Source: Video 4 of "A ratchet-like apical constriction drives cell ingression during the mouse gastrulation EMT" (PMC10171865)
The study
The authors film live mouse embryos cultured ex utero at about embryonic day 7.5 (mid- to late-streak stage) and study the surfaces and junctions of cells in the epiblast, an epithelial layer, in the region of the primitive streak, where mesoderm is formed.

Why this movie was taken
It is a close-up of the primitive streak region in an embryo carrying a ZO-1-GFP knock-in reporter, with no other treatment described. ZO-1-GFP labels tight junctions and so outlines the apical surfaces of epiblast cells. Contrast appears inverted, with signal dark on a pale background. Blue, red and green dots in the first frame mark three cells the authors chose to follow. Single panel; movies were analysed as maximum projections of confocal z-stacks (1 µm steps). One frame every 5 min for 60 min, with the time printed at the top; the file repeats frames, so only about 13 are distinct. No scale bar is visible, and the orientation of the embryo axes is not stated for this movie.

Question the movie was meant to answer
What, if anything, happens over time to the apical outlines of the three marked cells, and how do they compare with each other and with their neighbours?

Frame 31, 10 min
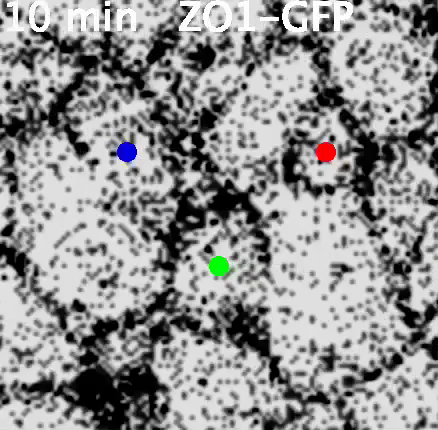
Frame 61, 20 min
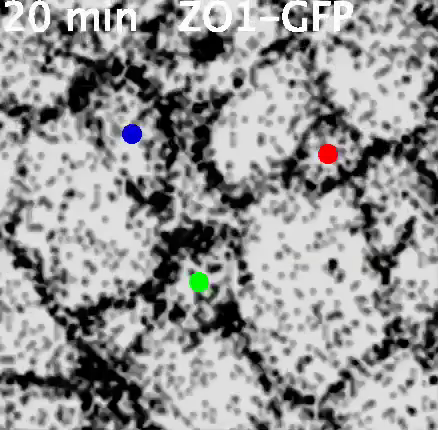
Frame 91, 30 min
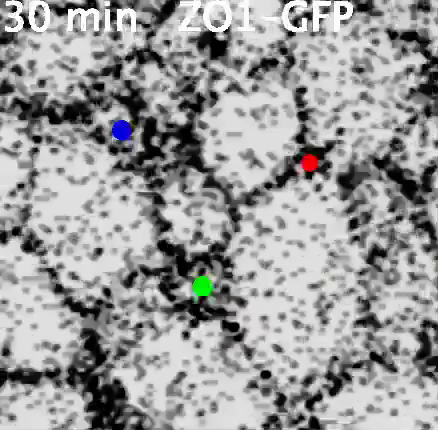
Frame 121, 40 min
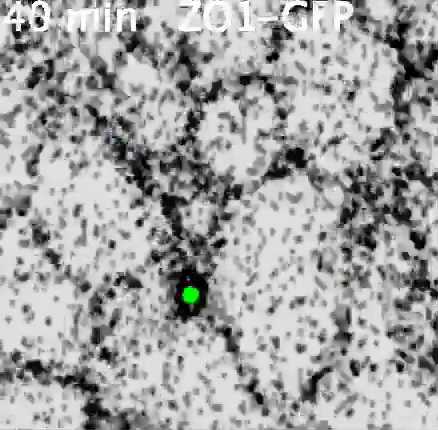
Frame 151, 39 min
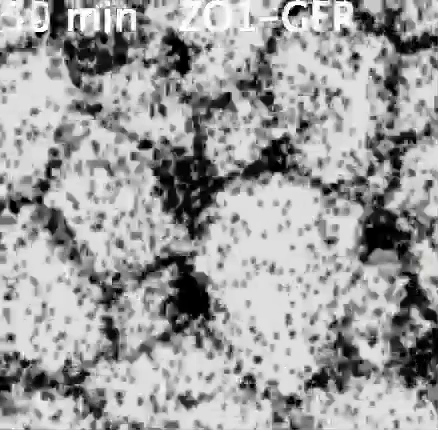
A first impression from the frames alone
An apex opens within a dense ZO-1 zone, widens while both neighbours constrict, then collapses as they finish. Seen: the zone between these cells is a thick ZO-1 band with no resolvable opening at 0-10 min. A small apex is visible at 15 min, about double at 20 min and clear and rounded at 30 min. It loses about half its area by 40 min and becomes a dense cluster by 50 min and a narrow border by 60 min. The widening matches the fastest shrinkage of the elongated and central cells, and the narrowing starts as those two approach closure. Inference: neighbours may stretch it open and it may then contract in response, passing constriction from cell to cell. Alternatively, a late-arriving apex opens only briefly before leaving. Plain one-way constriction does not predict this reversal. It is a single cell, and projection tilt could hide an earlier small apex.

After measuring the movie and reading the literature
A crowded cell surface opens, then closes
In one film of the mouse primitive streak, a cell surface that could not be seen at first opens inside a dense junction patch while nearby cells shrink and then closes again; one similar event appears in a second film, but no signal passing from cell to cell could be shown.

In the mouse primitive streak, epiblast cells shrink their apical surfaces and leave the sheet. This finding concerns one unmarked cell beside two marked, constricting cells. What would settle its cause is missing: there are no z-stacks, no myosin and no tension data, and the one causal test I could run was negative.

The observation holds for that cell. At 0 and 5 min the zone is solid ZO-1 signal. At 10 min a small gap is arguable, and by 15 min a 1 um spot is as pale as a cell interior. The opening measures about 1.5, 5.6, 7.7, 9.2, 8.4 and 2.3 um2 at 15-40 min, and the zone is dark again at 50 min. The published still at 15 and 30 min shows it. The match to the neighbours is loose: the central cell shrinks fastest before the opening is clear, and the opening still grows once that cell is nearly closed.

One similar event was found by eye in Video 7. The authors' segmentation adds a cell at 90 min that reaches about 12 um2 and falls to about 2 by 115 min, as the large cell beneath it closes. That makes two cells in two movies, possibly of one embryo. Video 2 contains Video 4 and adds nothing independent. Part of the Video 7 onset may be redrawn borders, since the 85 min image is noisy.

Does constriction pass from cell to cell? In Video 7, area changes of 14 neighbour pairs were no more related than those of 22 non-neighbour pairs, at any lag from 0 to 20 min (p 0.57-0.72). The test is weak, but it gives no support. Growth before constriction is also not the rule: 3 of 9 tracked cells grew clearly, 4 hardly at all. The reader's stretch-and-relay idea is therefore untested in Video 4 and unsupported in Video 7.

Could nearly closed cells reopen? No cell was followed through that sequence, and none of the three marked cells visibly reopens; the central one stays dark to 60 min. In Video 7 the site was only a thin border at 55-60 min, so the patch was not a persisting remnant.

The most likely reading is ordinary: a squeezed or tilted apex is exposed as space opens, then constricts in its own time. The thin border in Video 7 weakens even this, and projection or a new arrival remain open. The paper already reports that neighbours may expand or contract and plots one that does both. What I did not find described is an apex emerging from an unresolved patch and closing again.

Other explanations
1. Projection or tilt only, constant true area (about 20%). For: maximum projections; the broad dark band could be oblique junctions. Against: similar event in a denoised movie. Not excluded.
2. New, re-inserted or post-division apex (about 15%). For: nothing resolvable at 0-5 min; in Video 7 only a thin border at 55-60 min. Against: dense ZO-1 marks both sites just before opening; no nuclear or z data.
3. Stretch-triggered relay between neighbours (about 5%). For: closure follows near-closure of a neighbour in both events. Against: in Video 7, area rates of 14 neighbour pairs and 22 non-neighbour pairs do not differ at lags 0-20 min (means 0.04, 0.06, 0.01, 0.10, 0.10 against -0.02, 0.00, 0.05, 0.06, 0.14; p 0.57-0.72; at 20 min 12 and 21 pairs). Caveat: neighbour pairs were assigned by eye and held fixed, pairs share cells, 5 min sampling, and no planted signal was tested, so a weak relay is not ruled out. For the new cell itself there are 6 rates, one using an assumed zero: -0.86 with the upper left neighbour, -0.44 with the upper right, not computable with the lower one. This is too few to use.
4. Mistracking or relabelling (about 8%). Video 4: own dark border at 15-30 min with both marked cells visible. Video 7: the 85 min image is noisy, and the adjoining cells lose 6, 3 and 12 um2 as the new cell gains 6, so its onset could partly be a redrawn border.
5. Compression artefact (about 2%). Against: Fig 1G shows the opening; signal fades slowly (109 to 90), which cannot re-darken a site.

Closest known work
Nearest opened: PMC10171865, the source. Same: neighbours expand or contract asynchronously, and one plotted neighbour expands then constricts. Left as new: two cells whose apex is first unresolved in dense ZO-1, opens to roughly 10 um2 and closes.
PMC8284804 (opened, passages): Drosophila furrow model in which tensile feedback spreads constriction in chains and other cells expand. Same idea as the relay; different tissue, and my test in Video 7 gave no support.
Search openings only, not opened: PMC4029171 (chick streak community effect, Nodal-dependent, not area coupling); PMC12274442 (Xenopus apical emergence, cells integrate into the surface); PMC10247533 (mouse node rosettes intercalate into the surface); PMC8460252 (zebrafish incomplete delamination with lasting apical contacts).

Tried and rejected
Earlier history from Video 2: none, same start time (checks gave no output). Large-neighbour areas in Video 4 leaked (over 200 um2) and were dropped, as was the elongated cell at 10 min. First Video 7 segmentation merged cells, replaced in a check. Neighbour-lag test: null. Tried to count how many dense patches later open: search windows reached neighbouring pale cells, so no clean denominator came out. Following the site past 60 min in Video 2 was too coarse to score.

